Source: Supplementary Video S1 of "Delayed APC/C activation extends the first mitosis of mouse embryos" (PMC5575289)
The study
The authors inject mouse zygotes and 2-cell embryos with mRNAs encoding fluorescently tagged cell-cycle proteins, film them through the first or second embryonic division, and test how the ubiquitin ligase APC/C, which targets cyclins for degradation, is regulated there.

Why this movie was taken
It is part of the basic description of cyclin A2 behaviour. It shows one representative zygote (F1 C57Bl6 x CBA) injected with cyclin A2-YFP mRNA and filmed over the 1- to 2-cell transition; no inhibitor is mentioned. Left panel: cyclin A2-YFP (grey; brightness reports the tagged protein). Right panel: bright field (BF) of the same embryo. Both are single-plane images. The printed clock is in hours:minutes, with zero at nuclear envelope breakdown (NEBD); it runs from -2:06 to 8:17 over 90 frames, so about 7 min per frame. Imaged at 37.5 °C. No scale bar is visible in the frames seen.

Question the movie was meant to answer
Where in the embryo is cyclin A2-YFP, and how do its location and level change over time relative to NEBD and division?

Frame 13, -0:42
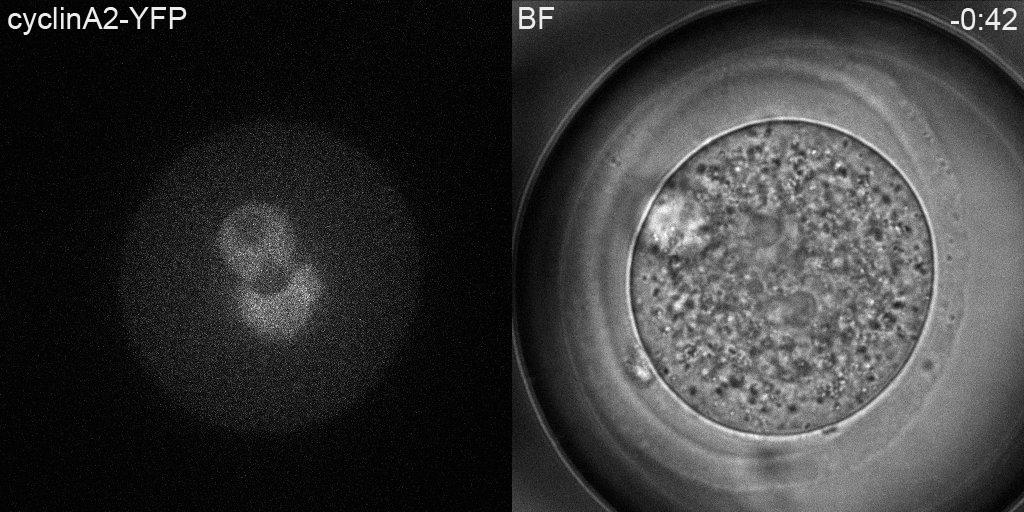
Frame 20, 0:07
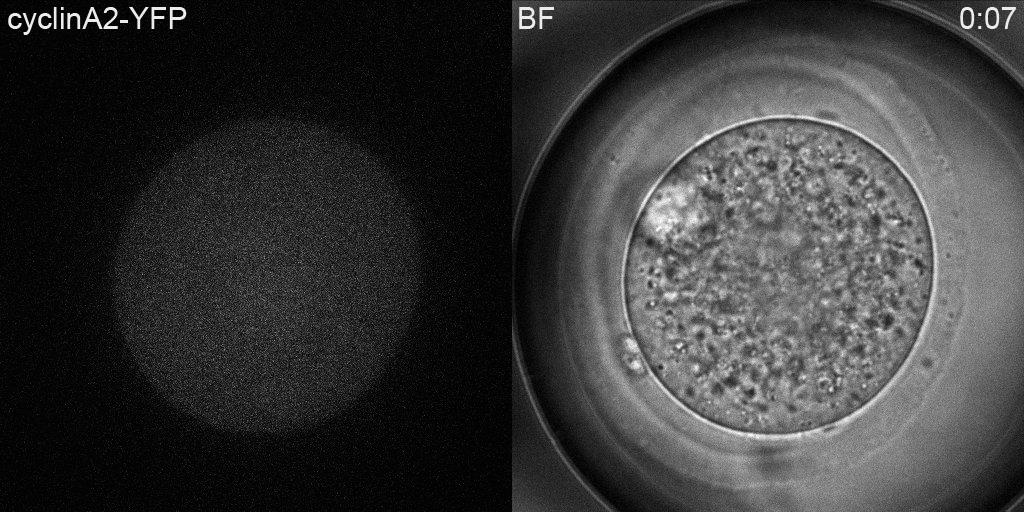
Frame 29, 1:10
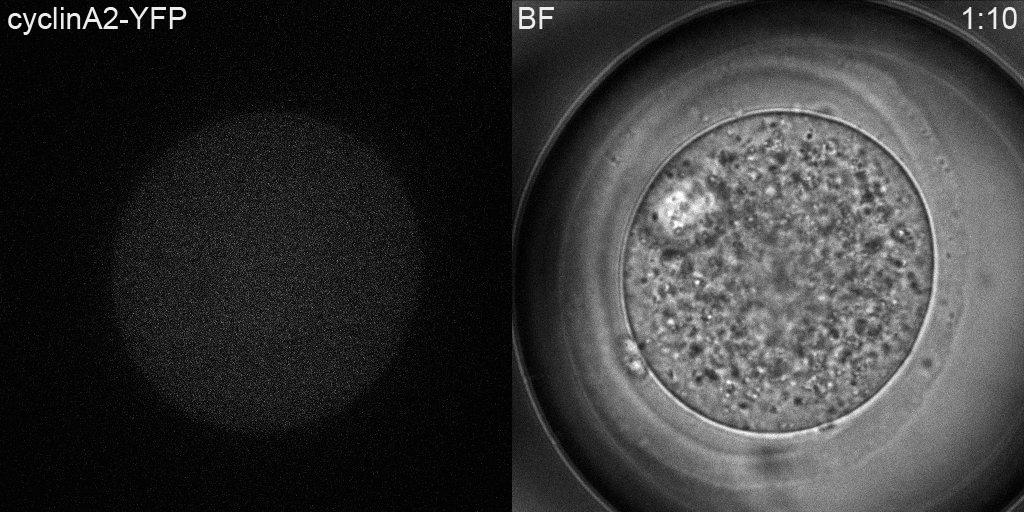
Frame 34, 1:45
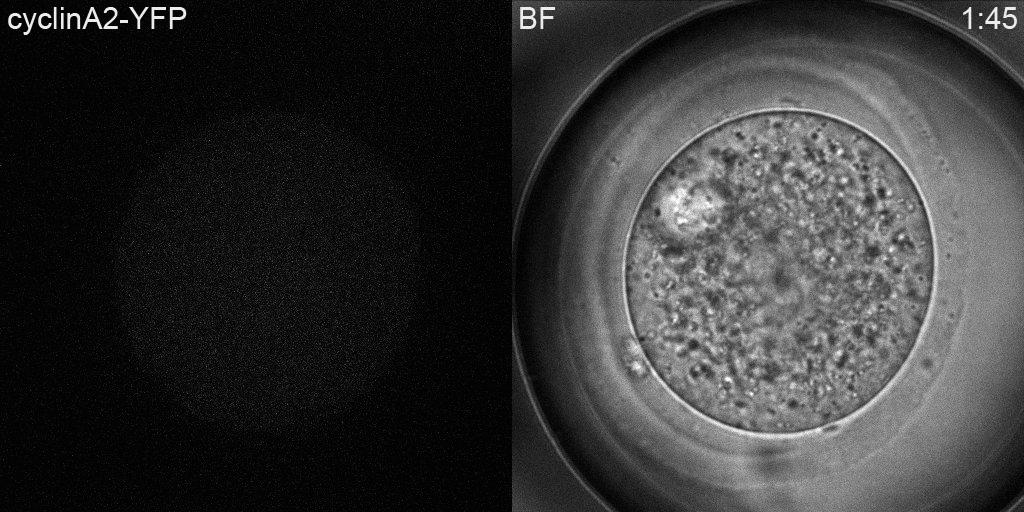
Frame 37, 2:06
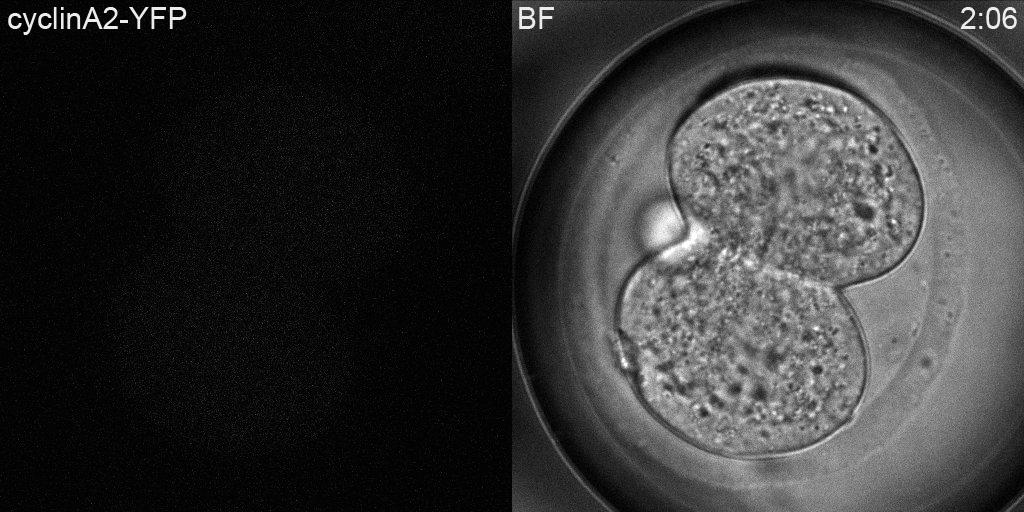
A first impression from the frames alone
Cyclin A2 holds level for about half an hour after NEBD before net loss begins. Seen: after mixing, cyclin A2-YFP stays level to about 0:28 and first dips at 0:35. Known: in somatic cells cyclin A2 destruction typically begins soon after NEBD, even with the spindle checkpoint active. Inference: APC/C may become active late in the first mitosis, which would also help explain why division takes about two hours from NEBD. Continued synthesis or excess substrate could instead mask early destruction. Since the study concerns APC/C regulation, its authors may already treat this delay as a main result.

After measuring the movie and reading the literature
Cyclin A2 waits half an hour before falling
In the one dividing one-cell mouse embryo filmed here, the cell-cycle protein cyclin A2 stays level for about half an hour after the nuclear envelopes break down and only then falls; this is real, and it is the paper's own main result.

Cyclin A2 is normally among the first proteins destroyed in mitosis: in somatic cells APC/C attacks it at nuclear envelope breakdown even while the spindle checkpoint is active. The first reader noticed that this zygote behaves differently, and that is correct in the one embryo available. Once the pronuclear pool has mixed into the cytoplasm, the signal is flat from 0:00 to 0:28 (slope 0.003 +/- 0.011 units/min), first falls at 0:35, and then falls ever faster, from 0.7 to about 3 % per minute. All six sectors of cytoplasm fall together. Saturation, background drift, bleaching and repeated frames do not explain it. The exact onset depends on the fit, about 20 to 35 min.

The finding is the paper's title result. Fig 1a appears to show this embryo, Fig 1c the averaged plateau, and Table 1 a median onset of 39 min in 30 zygotes against 0 min in 37 two-cell embryos. Those averages come from summed slices, not one plane. The authors already ran several tests the reader asked for: first against second mitosis, checkpoint inhibition (3 min) and Plk1 gain or loss. A later paper finds the same late onset with securin and a cyclin B fragment, using degron-mutant securin, but sees no significant shortening of zygote mitosis by reversine.

The reader's link to the long division needs narrowing. In the paper, onset of B1 loss, not of A2 loss, correlates with M-phase length, and extra A2 is reported not to move B1 onset. Both delays are read as signs of late APC/C activity.

What is untested is whether destruction is absent or merely balanced during the flat phase. The authors argue for delayed rather than partial activation, but no degron-mutant A2, photoconversion or translation block was found, and their onset score ignores slow loss. Securin and B1 rise after NEBD in zygotes, so translation continues, and A2 concentration stops rising here. However, the embryo's section also grows, and size-scaled totals still rise at 0.036 to 0.053 against about 0.075 units/min before, so dilution may explain much of the stop. One published zygote shows A2 rising after NEBD, and securin is nearly flat in control parthenogenotes. I therefore put hidden early destruction at only 0.15.

Verdict: a real observation, already the source paper's main result with better numbers.

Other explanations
1) Slow destruction from NEBD balanced by continued synthesis (about 0.15; lowered after). For: A2 concentration stops rising near NEBD, while average securin-GFP rises about 28% in zygotes and B1-Ruby about 5%, so injected mRNA is still translated; A2 stays flat in BI2536 while B1 rises. Against: section-size growth could account for much of the stop; in 1 zygote of Fig 2b A2 rises about 8% to about 36 min; average A2 already flattens before NEBD; control securin in parthenogenotes is also nearly flat after NEBD (Fig S3a), so post-NEBD rise is not universal. Untested directly. 
2) Swelling or rounding dilutes continuing synthesis (about 0.15 as a contributor): section radius +1.4% over the plateau, but one plane cannot separate swelling from rounding, and the bright-field radius (162.9-165.6 px) is too noisy. It would favour absent destruction. 
3) A2 translation falls in M-phase (about 0.1): untested; rising securin and B1 argue against a general stop. 
4) Excess injected substrate masks loss (under 0.1): the stated needle dose is the same for A2 in both stages and 2-cell embryos lose A2 at once, but matched expression is not shown. 
5) Saturation, bleaching, display scaling, repeated frames (under 0.03): excluded by checks.

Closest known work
PMC5575289 (source, opened, full text): same finding, apparently the same embryo, n = 30 plus perturbations; nothing is left as new in the observation. PMC10965688 (opened, passages), nearest independent paper: same late APC/C onset in zygotes and onset at NEBD in 2-cell embryos; differs in using securin and a cyclin B fragment, adds degron-mutant securin, and finds no significant reversine effect on zygote mitosis length. PMC6712056 (opened, passages; abstract): cyclin A2 is degraded under an active checkpoint in HEK cells; the contrast case. PMC2946930 (abstract only, not opened): cyclin B1 synthesis sustains a checkpoint arrest; related to rival 1, differs in protein and cells. Left as new: only an untested caveat about what the flat phase means.

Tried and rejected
Saturation, background drift, bleaching and repeated frames as causes of the plateau: rejected. Whole-section mean instead of ring: same plateau, -0.007 +/- 0.006 /min. A local start of loss: 6 of 6 sectors fall within error together. My own earlier idea that total A2 gain stops at NEBD: weakened, since size-scaled totals still rise at 0.036-0.053 /min. The volume-corrected extrapolation also missed the NEBD level by about 1 unit and shifts by 4 units with the assumed nuclear fraction, so only slopes are used. Bright-field outline for swelling: too noisy. Searches on zygote M-phase translation and Xenopus cyclin A gave nothing closer.

